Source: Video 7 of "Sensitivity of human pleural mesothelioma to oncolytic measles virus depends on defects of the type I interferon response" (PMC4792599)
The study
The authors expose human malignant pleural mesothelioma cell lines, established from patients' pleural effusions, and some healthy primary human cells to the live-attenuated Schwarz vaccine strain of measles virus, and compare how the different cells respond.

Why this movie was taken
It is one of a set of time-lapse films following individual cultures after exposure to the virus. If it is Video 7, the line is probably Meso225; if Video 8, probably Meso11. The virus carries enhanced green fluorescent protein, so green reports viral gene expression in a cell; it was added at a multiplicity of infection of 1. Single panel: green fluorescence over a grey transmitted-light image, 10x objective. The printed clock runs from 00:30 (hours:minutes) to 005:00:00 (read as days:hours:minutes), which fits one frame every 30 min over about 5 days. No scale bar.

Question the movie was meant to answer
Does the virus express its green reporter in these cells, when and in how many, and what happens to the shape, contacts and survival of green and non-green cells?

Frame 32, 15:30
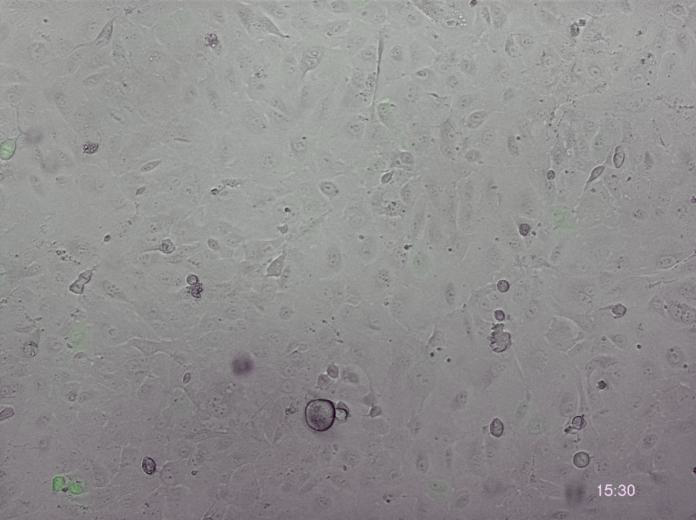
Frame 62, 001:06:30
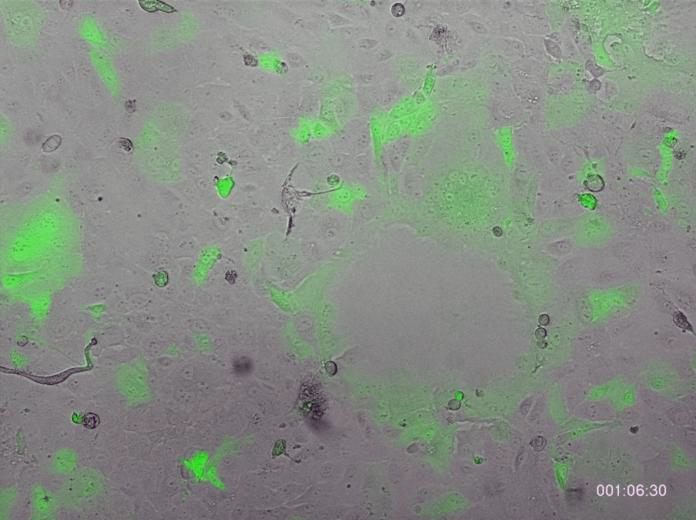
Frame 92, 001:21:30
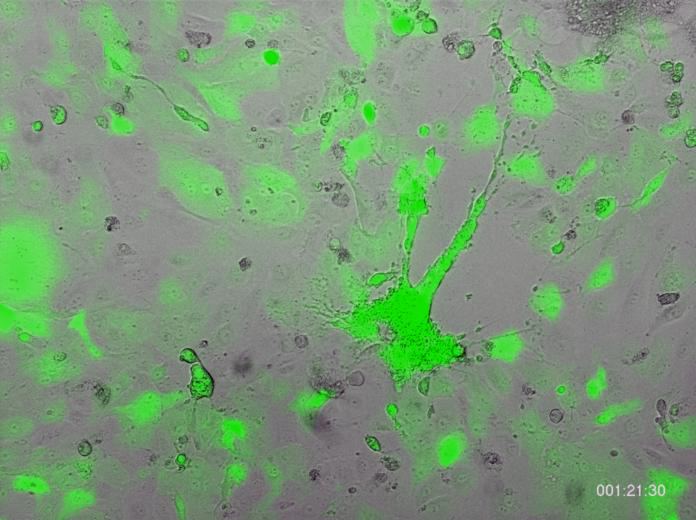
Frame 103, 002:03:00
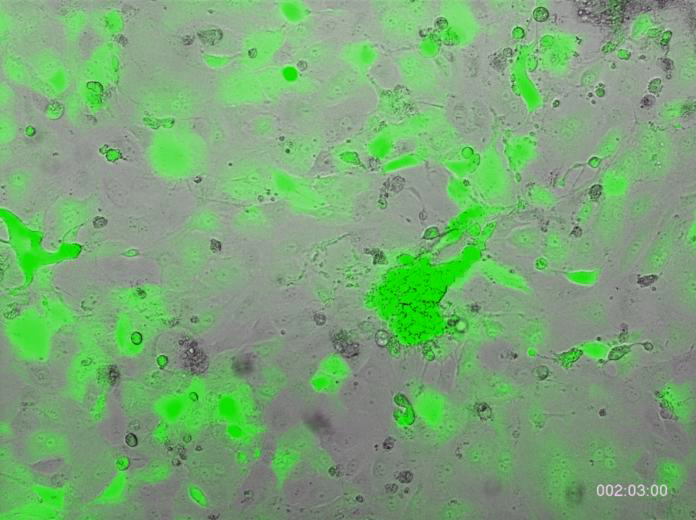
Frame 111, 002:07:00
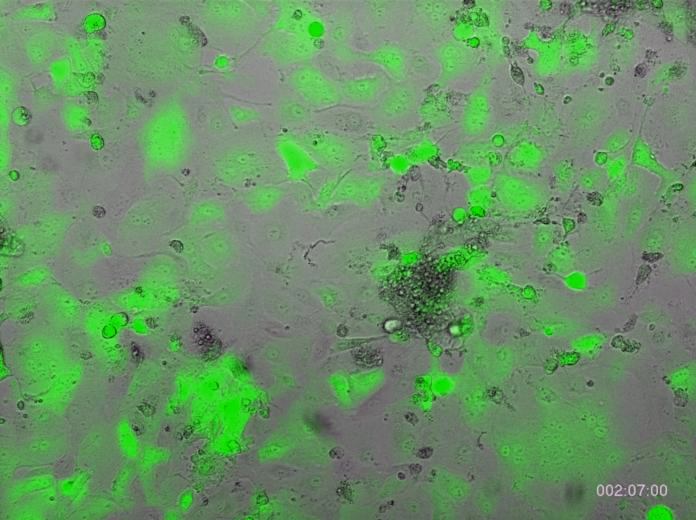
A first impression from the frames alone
A large, nearly circular, nucleus-free disc opens inside a forming syncytium and later closes. The area is smooth and poor in nuclei by 24:00, probably already at 20:30, when surrounding GFP is very dim. By 27:30-31:00 it is a wide disc enclosed by faint multinucleate cytoplasm, and it shrinks with a soft GFP border until closed at 42:00. One or two hours after closure the syncytium tears away. The nuclei once there have gone, debris does not collect inside, and the border is a soft gradient, unlike the sharp edges of later bare substrate. It could be a dewetting hole, a giant vacuole, or a very thin organelle-free lamella with nuclei displaced to a ring. The lamella reading would mean no hole ever closed. It also suggests fusion and rearrangement can outrun visible GFP.

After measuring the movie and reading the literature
Giant hole opens and reseals in fused cells
In one measles-infected mesothelioma film, a thin sheet of apparently fused cells once opened a round, bare-looking hole far wider than a cell, held it for about half a day, then refilled it suddenly before tearing apart.

One clear event in one film: this is the limit of the claim. Open floor, fusion at the time of opening, and contraction as cause were not tested and cannot be without a membrane dye, dextran, z-sections or an inhibitor.

The observation holds, with a corrected start. At frames 42-48 the region is a smooth sheet with few nuclei and a nuclear cluster above. At 49-50 the cluster is a dark ball; an edge and fibres appear at 50-51 and form a closed scalloped outline by 52-54. So the hole begins at about 24-25 h. Its radius is 84-89 px at frames 57-72 and at least 77 px for 11.5 h; it then reads 67.5, 62 and 49 px at frames 82-84 and is gone at 85. Time stamps are continuous.

Inside there are no nuclei; the one lasting mark is optical. Interior GFP stays within 2.7 units of baseline through frame 76 while the ring reaches 36; it rises to 7.8 by 84. Texture matches late bare substrate, but so does the intact sheet at frame 44, so texture decides nothing. The rim did not measurably soften, and its profile falls to a flat floor over 20-25 px, against about 10 px at a torn edge.

At closure, total GFP nearby stays within about 6% over frames 82-86 while the centre rises tenfold and the ring dims. By eye a dark rounded cell is carried inward at 83-85. A new gap and collapse follow at 87-89.

Against my reading, patch tracking outside the rim showed no outward retraction at opening and only weak inward motion at closure. A rod-like cell or process also broke up there just before opening. I therefore hold a dewetting-like through-hole at 65%, a very thin lamella at 22% and an ordinary gap at 8%.

Among four other films, none gives a clear repeat. The probable Meso11 film shows a partial one, cut by the image edge and with floor GFP not clearly at background. The other three show none in sampled frames.

The source paper mentions syncytia and plots mean fluorescence, not holes. The nearest opened paper describes resealing holes by cellular dewetting in toxin-treated endothelium at about 10 um radius; contraction-opened holes in muscle-cell sheets are also known. What remains new is the setting, size and duration.

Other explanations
Very thin, organelle-free lamella with thick cytoplasm displaced to a ring: 22%. For: a smooth sheet precedes the edge; no outward tissue motion was measured at opening; abrupt final filling; interior GFP rise at 78-84. Against: a distinct edge with fibres appears; interior GFP is about 7% of the ring at frame 76, halo included.
Ordinary gap among not yet fused cells: 8%. For: GFP is too dim at 24 h to prove fusion; a thin rod-like cell or process crosses the lower part of the area at 42-48 and is broken up or gone by 49-50. Against: no rounding-up of cells seen in the core; a continuous green ring later encloses it.
Giant vacuole or fluid blister: 3%. For: roundness, sudden loss. Against: cytoplasm above or below should be green; the early outline is angular with fibres.
Focus or display artefact: 2%. Display gain varies between frames, but stamps are continuous, neighbours stay sharp and GFP is redistributed.

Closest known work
PMC5490010 (opened, passages), nearest: toxin-treated endothelial cells open transcellular holes by 'cellular dewetting', about 10 um maximum radius, stabilised by an actomyosin cable and resealed by membrane extensions. Same: transient hole through thin continuous cytoplasm, plateau, resealing. Different: toxin, single cells, much smaller. Left as new: only the setting (viral syncytium), size and duration, from one event.
PMC10008632 (opened, passages): contraction opens a hole in a smooth-muscle sheet, then retraction, tear-off and clumps. Same: contraction, hole, later clump. Different: separate uninfected cells; no resealing in the passages read.
PMC13469578 (not opened, abstract opening seen): model of spontaneous holes in monolayers.
PMC8472861 (not opened): henipavirus syncytia review. PMC5609906 (not opened): measles virus in mesothelioma. No hole in the part seen of either.

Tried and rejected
Texture-thresholded hole area returned zero in every frame and was discarded. The connected GFP-threshold area was noisy and was replaced by ray radii; ray radii before frame 54 and after 84 are not meaningful as a hole. Patch flow gave no outward motion at opening and only weak inward motion at closure, with implausible outliers (-27 px), so it does not support the mechanism. Temporal control on late bare substrate: one site 13.2, higher than the disc's 8.0-8.8, the other contaminated by debris (123), so this control failed to match. Texture was rejected as a test of bare floor versus lamella because the thin sheet at frame 44 is as smooth.

